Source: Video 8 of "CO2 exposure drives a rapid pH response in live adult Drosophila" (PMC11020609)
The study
The authors use a genetically encoded pH sensor to follow intracellular pH in living, intact adult female Drosophila given a pulse of CO2, comparing control flies with flies lacking Imaginal disc growth factors (Idgfs).

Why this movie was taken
It is one of the control recordings (y w;; tpHusion). The chilled fly is glued ventral side down to a glass-bottom dish, slightly flattened, and imaged by confocal microscopy through the abdominal cuticle. tpHusion is expressed ubiquitously and tethered to the plasma membrane. It fuses superecliptic pHluorin (green, brighter at higher pH) to FusionRed (magenta, relatively insensitive to pH). Single panel, both channels merged. The yellow outline marks the main-body follicle cells of an egg chamber, where intensity was measured. 100% CO2 is turned on at 1 min and off at 2 min. One frame every 15 s, clock printed from 00:00 to 10:00 min:sec. Scale bar 50 µm.

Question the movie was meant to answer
Does the sensor signal in the follicle cells change over the recording, and if so when, in which channel and how?

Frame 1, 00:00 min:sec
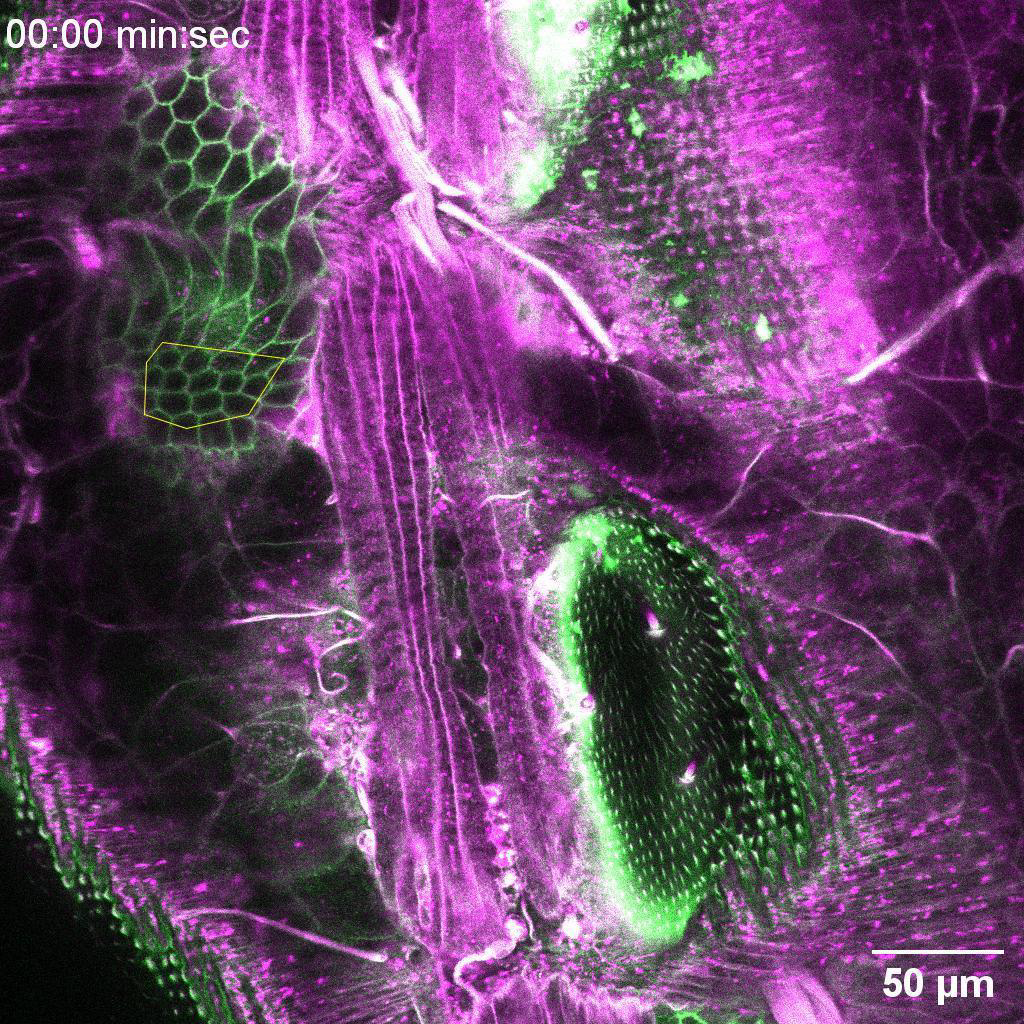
The follicular epithelium of a developing egg chamber is at rest, before CO2, in a living fly. Its cells form a continuous sheet around the germline, and tpHusion in their plasma membranes draws a closed polygonal net. The outlined main-body cells are small and closely packed, while cells beside them in the sheet are larger or drawn out, so cell shape differs by region. Around the egg chamber lie long body-wall muscle fibres and branching tracheae, the air tubes that carry gas directly to tissues. Part of the strong signal from cuticle and tracheal walls is probably autofluorescence, so those structures are poor pH readouts.

Animal cells normally hold cytosolic pH steady by buffering and by moving acid and bicarbonate across their membranes. The CO2 pulse will challenge this: the gas crosses membranes readily and hydrates, with carbonic anhydrase speeding the reaction, to yield protons and bicarbonate. If the cytosol acidifies, pHluorin should dim while FusionRed stays comparatively steady; a loss of both would instead suggest movement or a focus shift.

For now pHluorin clearly outlines the follicle cells and outweighs FusionRed there, which fits an unacidified baseline. The merge gives no absolute pH, and the FusionRed-dominated muscle need not be more acidic.

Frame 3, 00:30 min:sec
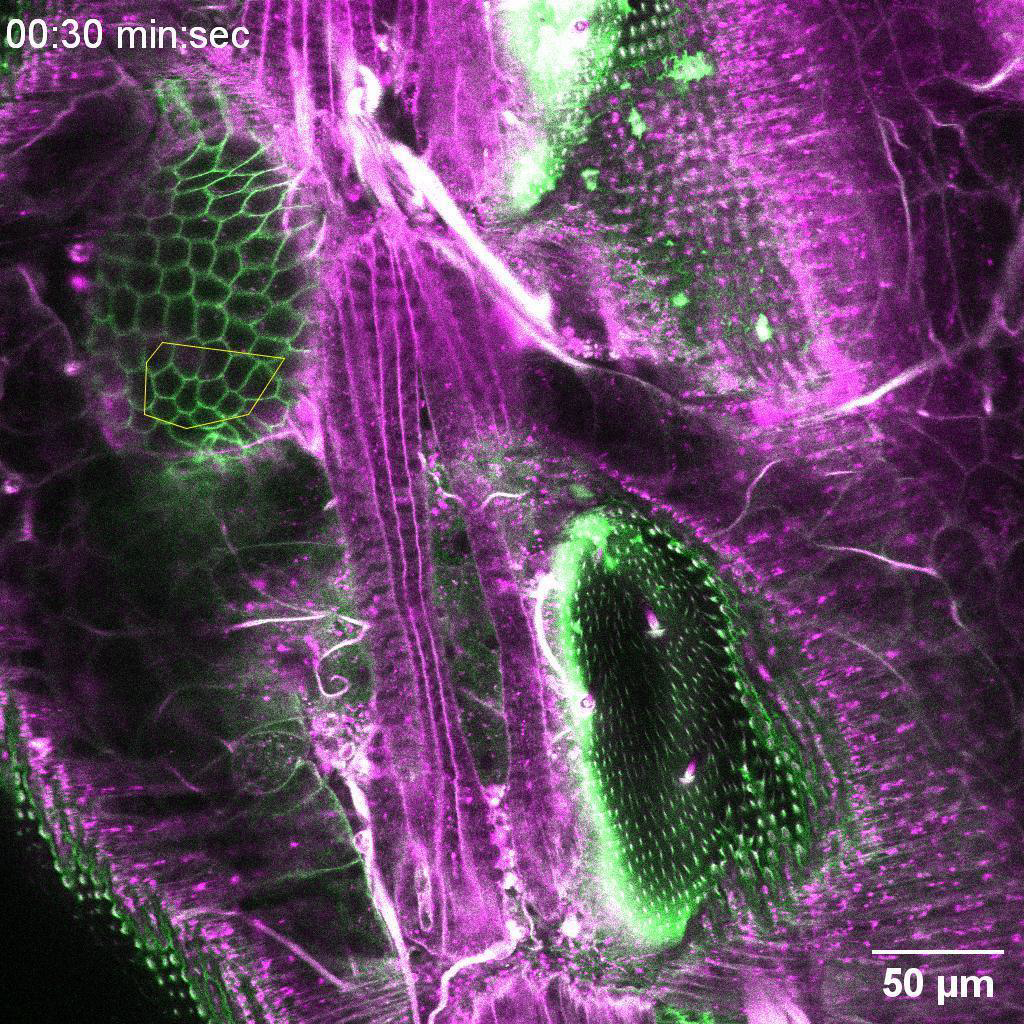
The follicular epithelium is still in its pre-CO2 baseline, but internal movement is shifting and deforming the egg chamber in this living fly. Cuticular hairs and bristles hold their places while the follicle cells and several tracheae move and the gap between neighbouring muscle fibres widens, so movement is inside the body rather than of the whole fly. Contraction of the ovary's muscle sheath, gut or body wall probably drives it; the source is not resolved.

pHluorin remains strong along the follicle-cell membranes. Within the outline it looks weaker at 00:15 and stronger again by 00:30, as different membranes come into the optical section, so this is no evidence of a pH change. The fixed outline does not follow the same cells throughout.

The drawn-out cells beside the outline have given way to more regular polygons, while cells at the chamber's far end now look stretched. The regional shape differences I noted earlier therefore probably reflect, at least partly, temporary deformation and section depth.

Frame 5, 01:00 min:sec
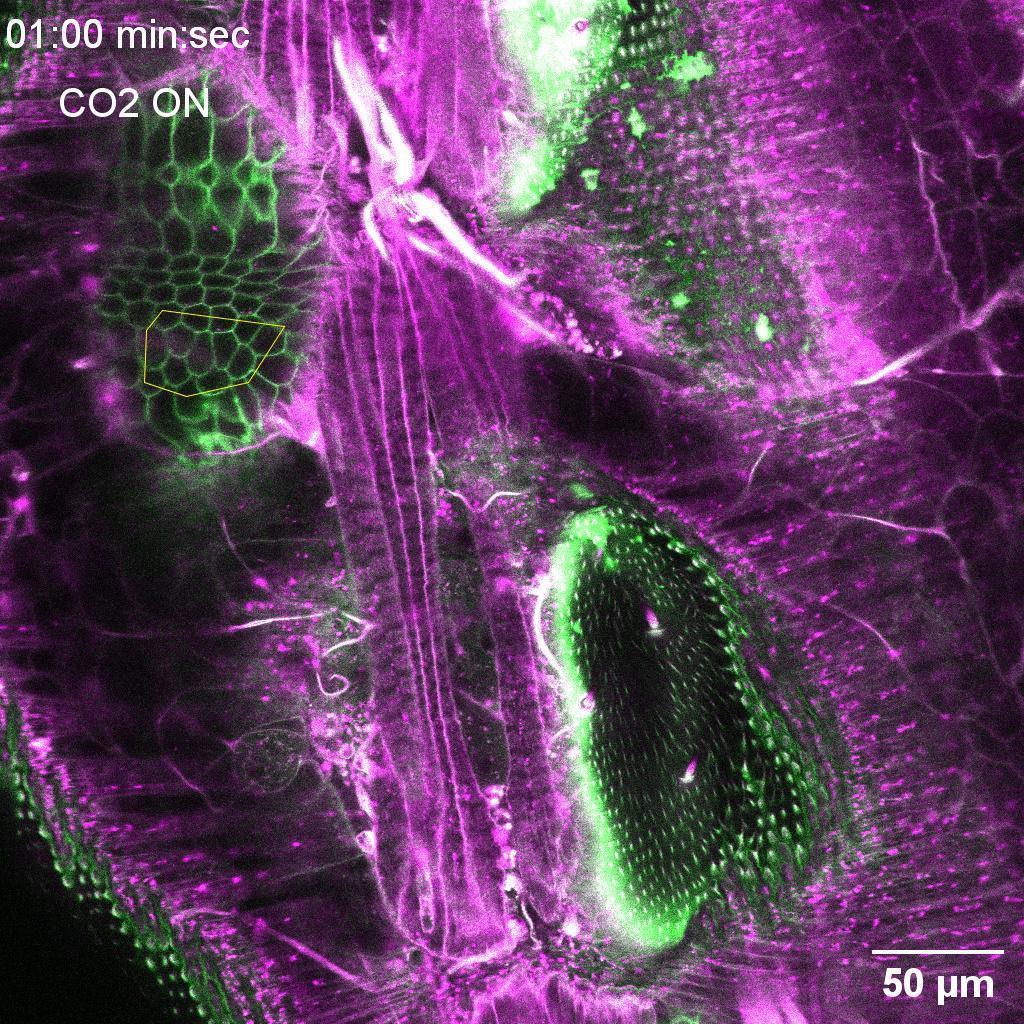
The first acid response appears as CO2 comes on, in tissue around the egg chamber, while internal movement still squeezes and stretches the chamber itself. Stationary body wall and tissue beside the long muscle fibres lose about a fifth of their pHluorin signal between 00:45 and 01:00 with FusionRed unchanged, so movement or defocus cannot explain it. The end of the body probably scanned first in this slow frame has not yet changed, which suggests that acidification begins within the seconds the scan takes.

In the outlined follicle cells pHluorin also falls by about a fifth from 00:45, but only to a level already seen before CO2, and membranes near both ends of the chamber remain bright. Acidification may have begun there too, but movement could produce the same dip. The outline has been repositioned since 00:30 and need not hold exactly the same cells.

At 00:45 most of the sheet is broad, regular polygons; by 01:00 a band just beyond the outlined region is flattened along the chamber's long axis, while cells toward the far end are drawn out lengthwise. Neighbours change shape this differently within 15 s while staying joined, which suggests local muscle force, probably contraction of the ovarian muscle sheath, rather than growth or rearrangement, though tilting of the sheet may contribute.

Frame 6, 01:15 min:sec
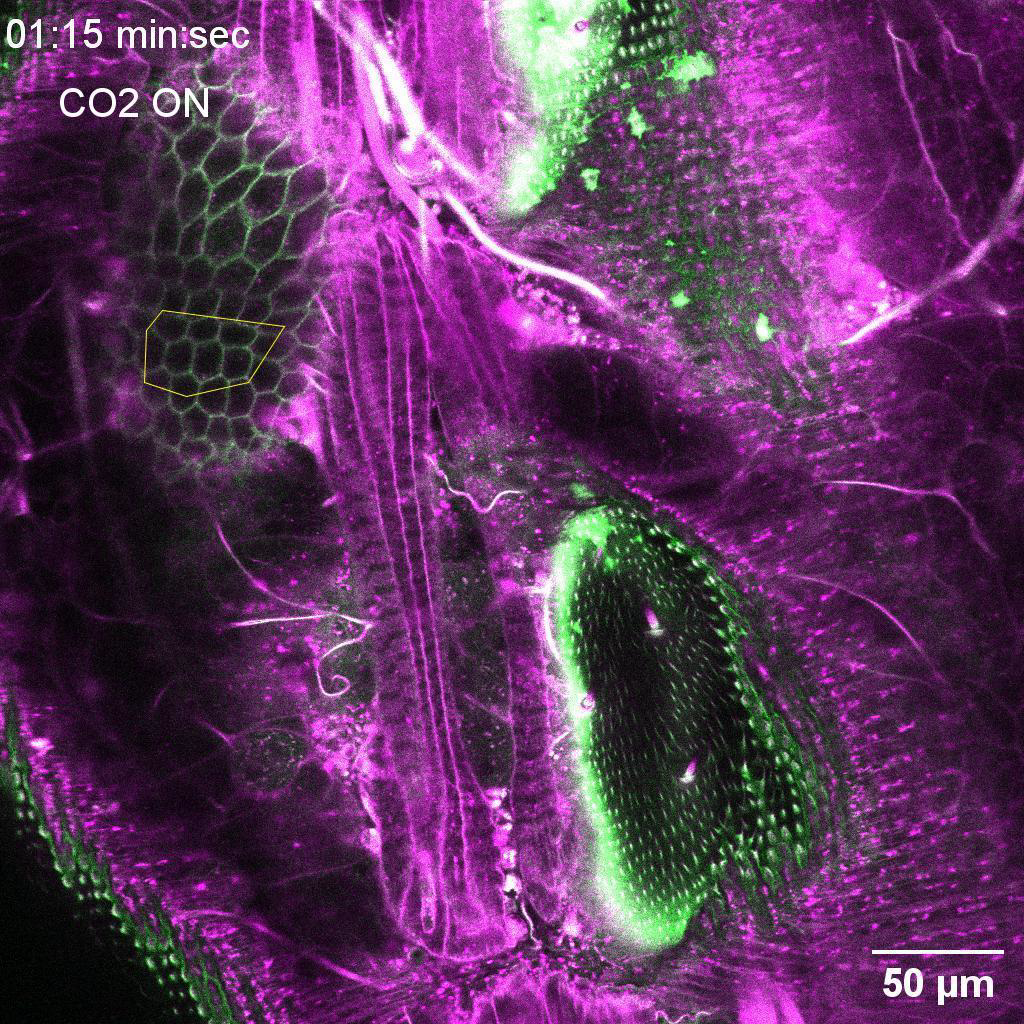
The follicle cells are very probably acidifying, about 15 s after CO2 came on, joining the loss that stationary tissue began to show at 01:00. pHluorin has dimmed along membranes throughout the sheet, including the ends that were still bright at 01:00; in the outlined cells it is about half its 00:45 level while FusionRed is nearly steady, so the net turns nearly neutral. The polygons remain sharply resolved and the cuticular hairs are about as bright as before, which argues against simple focus loss or a dimmer laser, though movement still blurs the exact size of the fall.

CO2 probably reaches the ovary through the tracheae and hemolymph, enters the cells and hydrates, releasing protons faster than buffering and acid export can remove them.

Internal movement continues: tracheae have shifted, and the flattened band of follicle cells has given way to regular polygons with neighbours still joined. That quick recovery supports temporary deformation rather than rearrangement, with section depth possibly contributing.

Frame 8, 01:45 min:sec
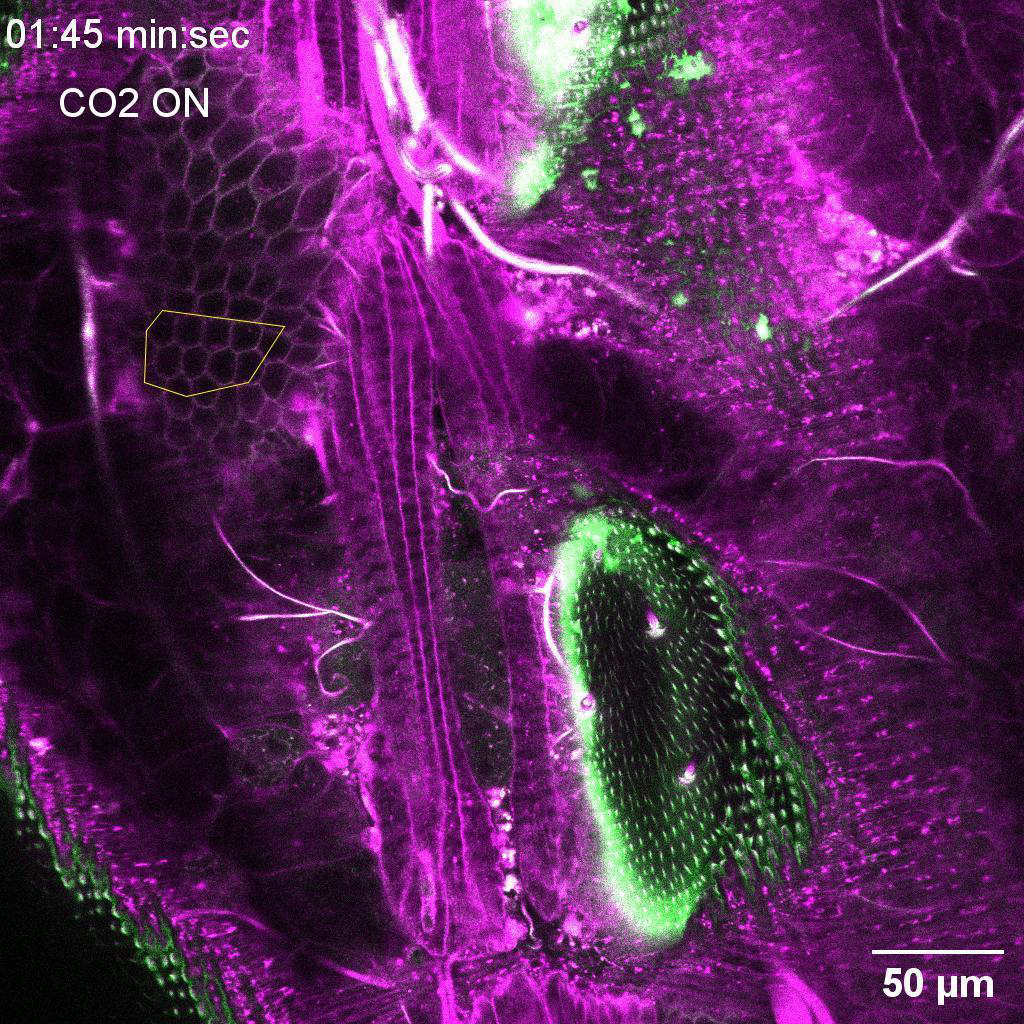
The follicle cells keep acidifying as CO2 flows, and this steady decline makes the response at 01:15 much more secure. pHluorin fades across the whole sheet at 01:30 and again by 01:45, when the outlined membranes hold about a quarter or less of their pre-CO2 signal; FusionRed falls far less and now dominates the faint net. The cell borders are still traceable and cuticular hairs stand out as strongly as before, so defocus is unlikely to explain the selective loss, though it may add to the overall dimming. Protons released by CO2 hydration are probably still outpacing buffering and acid export; protonating pHluorin's chromophore quenches it without removing the sensor from the membrane.

The body wall also loses its diffuse pHluorin signal between FusionRed-rich structures. Bright spots there lose about half of theirs, and the glowing patch beside the midline tracheae is starting to dim, so these areas probably contain sensor-bearing tissue and are not inert cuticle. Acidification therefore probably extends well beyond the ovary.

The chamber deforms less than before CO2, and the follicle cells keep much the same arrangement, although tracheae still shift. CO2 or acid may be quieting muscle contraction, but spontaneous pauses are possible.

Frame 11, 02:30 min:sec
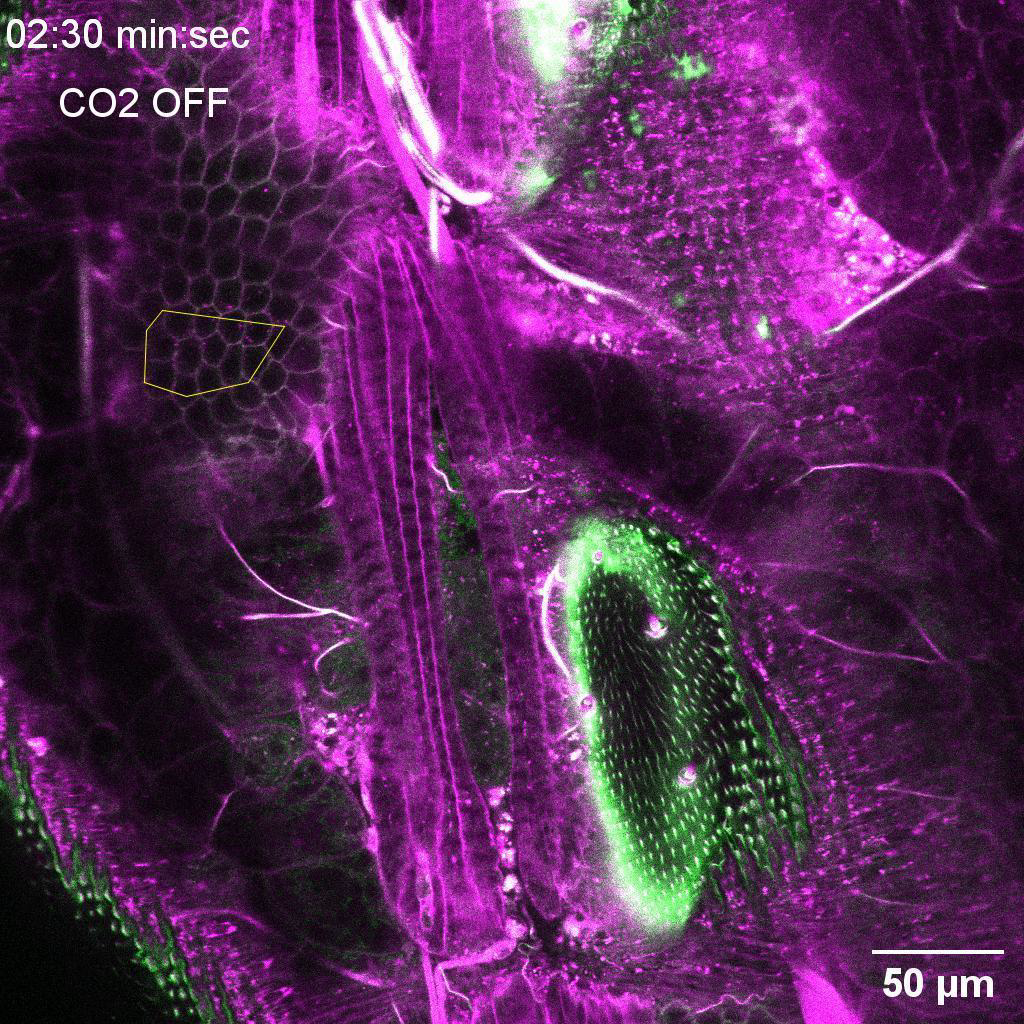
The follicle cells have stopped losing pHluorin signal and are probably starting to regain pH now that CO2 is off. Their membranes are still faint and FusionRed-tinged at 02:00, gain only slightly by 02:15, and by 02:30 form a clearer net with a larger pHluorin share, still far below baseline. As CO2 leaves through the tracheae, its hydration reaction should run backward and consume protons; acid export may help, but this movie cannot separate the two. The short lag probably reflects time for gas to clear from the hemolymph and tissues.

Diffuse pHluorin signal also returns between the body-wall muscle fibres, already by 02:15, and in tissue beside them, so recovery is probably not confined to the ovary. The glowing patch beside the midline tracheae instead keeps dimming until 02:15 and stays dim at 02:30; its near-saturated signal makes a true delay hard to judge. Tracheae shift and cuticular hairs dim over the same frames, so a change in depth may contribute to these differences; the shift in channel balance in the follicle cells is the better evidence. They remain regular polygons, without the strong squeezing seen before CO2.

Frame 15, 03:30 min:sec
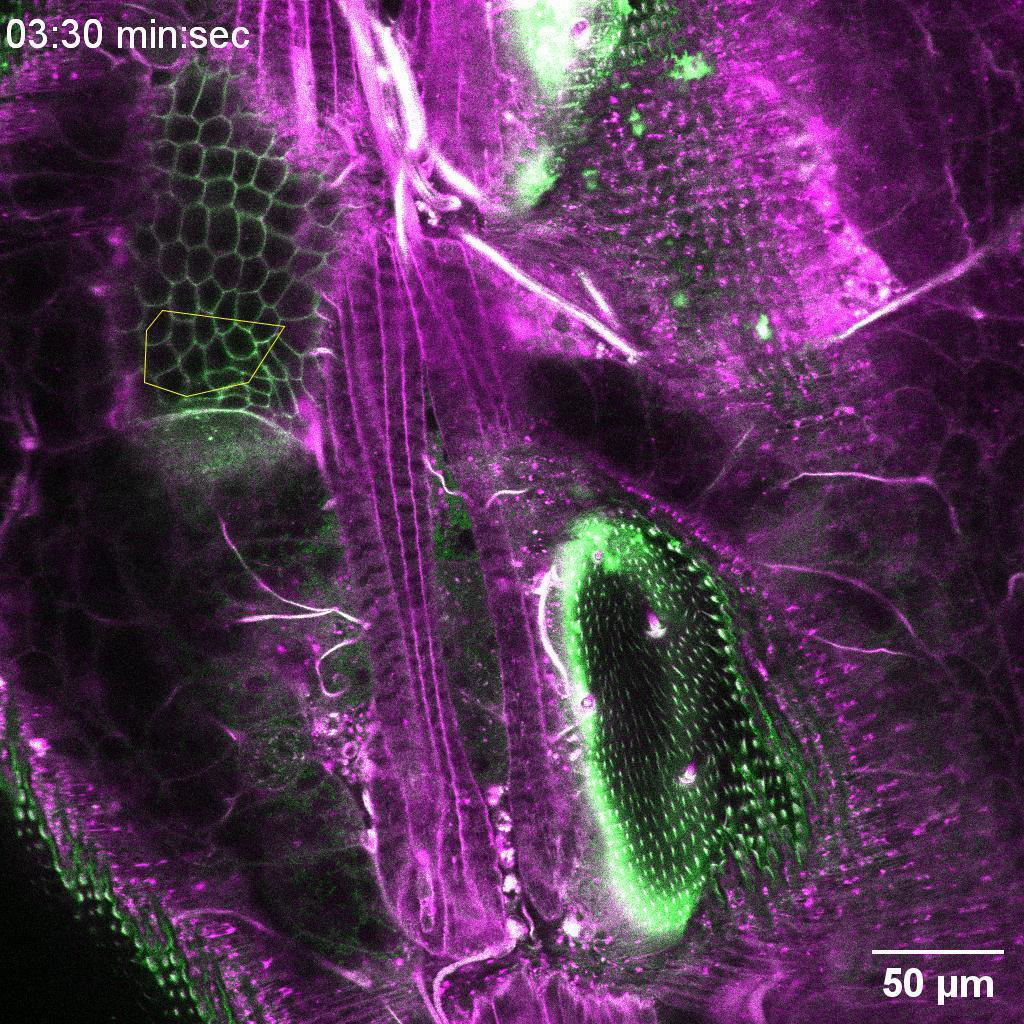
The follicle cells are regaining cytosolic pH, which strengthens the tentative recovery I noted at 02:30. Their membranes change only slightly by 02:45, turn pHluorin-tinged in and near the outline by 03:00, and carry a pHluorin-dominated net across the sheet by 03:15 and 03:30, though still weaker than before CO2. Cuticular hairs change little, and the channel balance itself shifts, so refocusing alone is a poor explanation. With CO2 leaving, bicarbonate and protons probably recombine and the gas diffuses away, perhaps helped by acid export; the minute-plus course suggests clearance from hemolymph and tissue limits the rate. The body wall lags: its diffuse pHluorin signal has made up less than half of its loss by 03:30, and the patch beside the midline tracheae is brightening too, as expected if recovery is body-wide.

A smooth curved edge with granular material behind it enters the section beyond the last follicle cells by 02:45. The cells next to it lie in flattened, crowded rows, and the edge changes from neutral to pHluorin-dominated along with them, so this structure probably shares the recovery. The sheet itself only drifts by several micrometres through 03:30, when tracheae shift again; movement is just beginning to return, perhaps as acid clears from muscle.

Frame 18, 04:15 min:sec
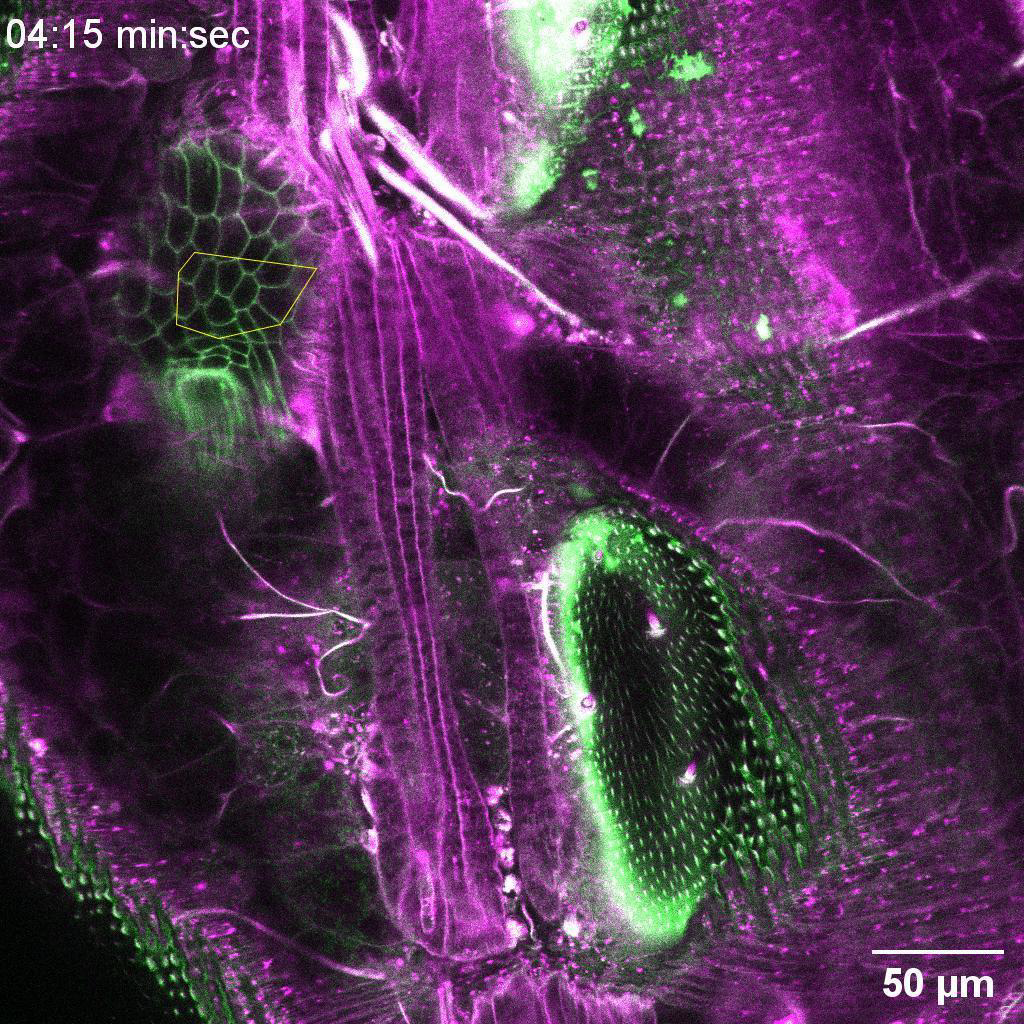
The ovary is moving vigorously again while its follicle cells hold, and perhaps still add to, their partly recovered pH. The egg chamber slides stepwise past the stationary cuticle and long muscle fibres. By 04:15 its curved end has narrowed: cells there are packed into flattened rows, neighbours along the side are pulled into long parallel strips, and cells at the far end are drawn out, while the outlined cells stay compact polygons. Deformation this strong, last seen before CO2, supports my guess that CO2 or acid had quieted muscle, probably including the ovarian sheath, and that contraction is returning.

pHluorin still dominates the follicle-cell membranes, but within the outline it gains little beyond frame-to-frame variation and remains below its pre-CO2 level. The much brighter curved end is better explained by crowded, folded or edge-on membranes than by a local pH rise. Diffuse pHluorin signal increases slightly among the body-wall spots and beside the cuticle patch but is still only about two thirds of its starting level, so recovery is continuing there, consistent with further CO2 clearance.

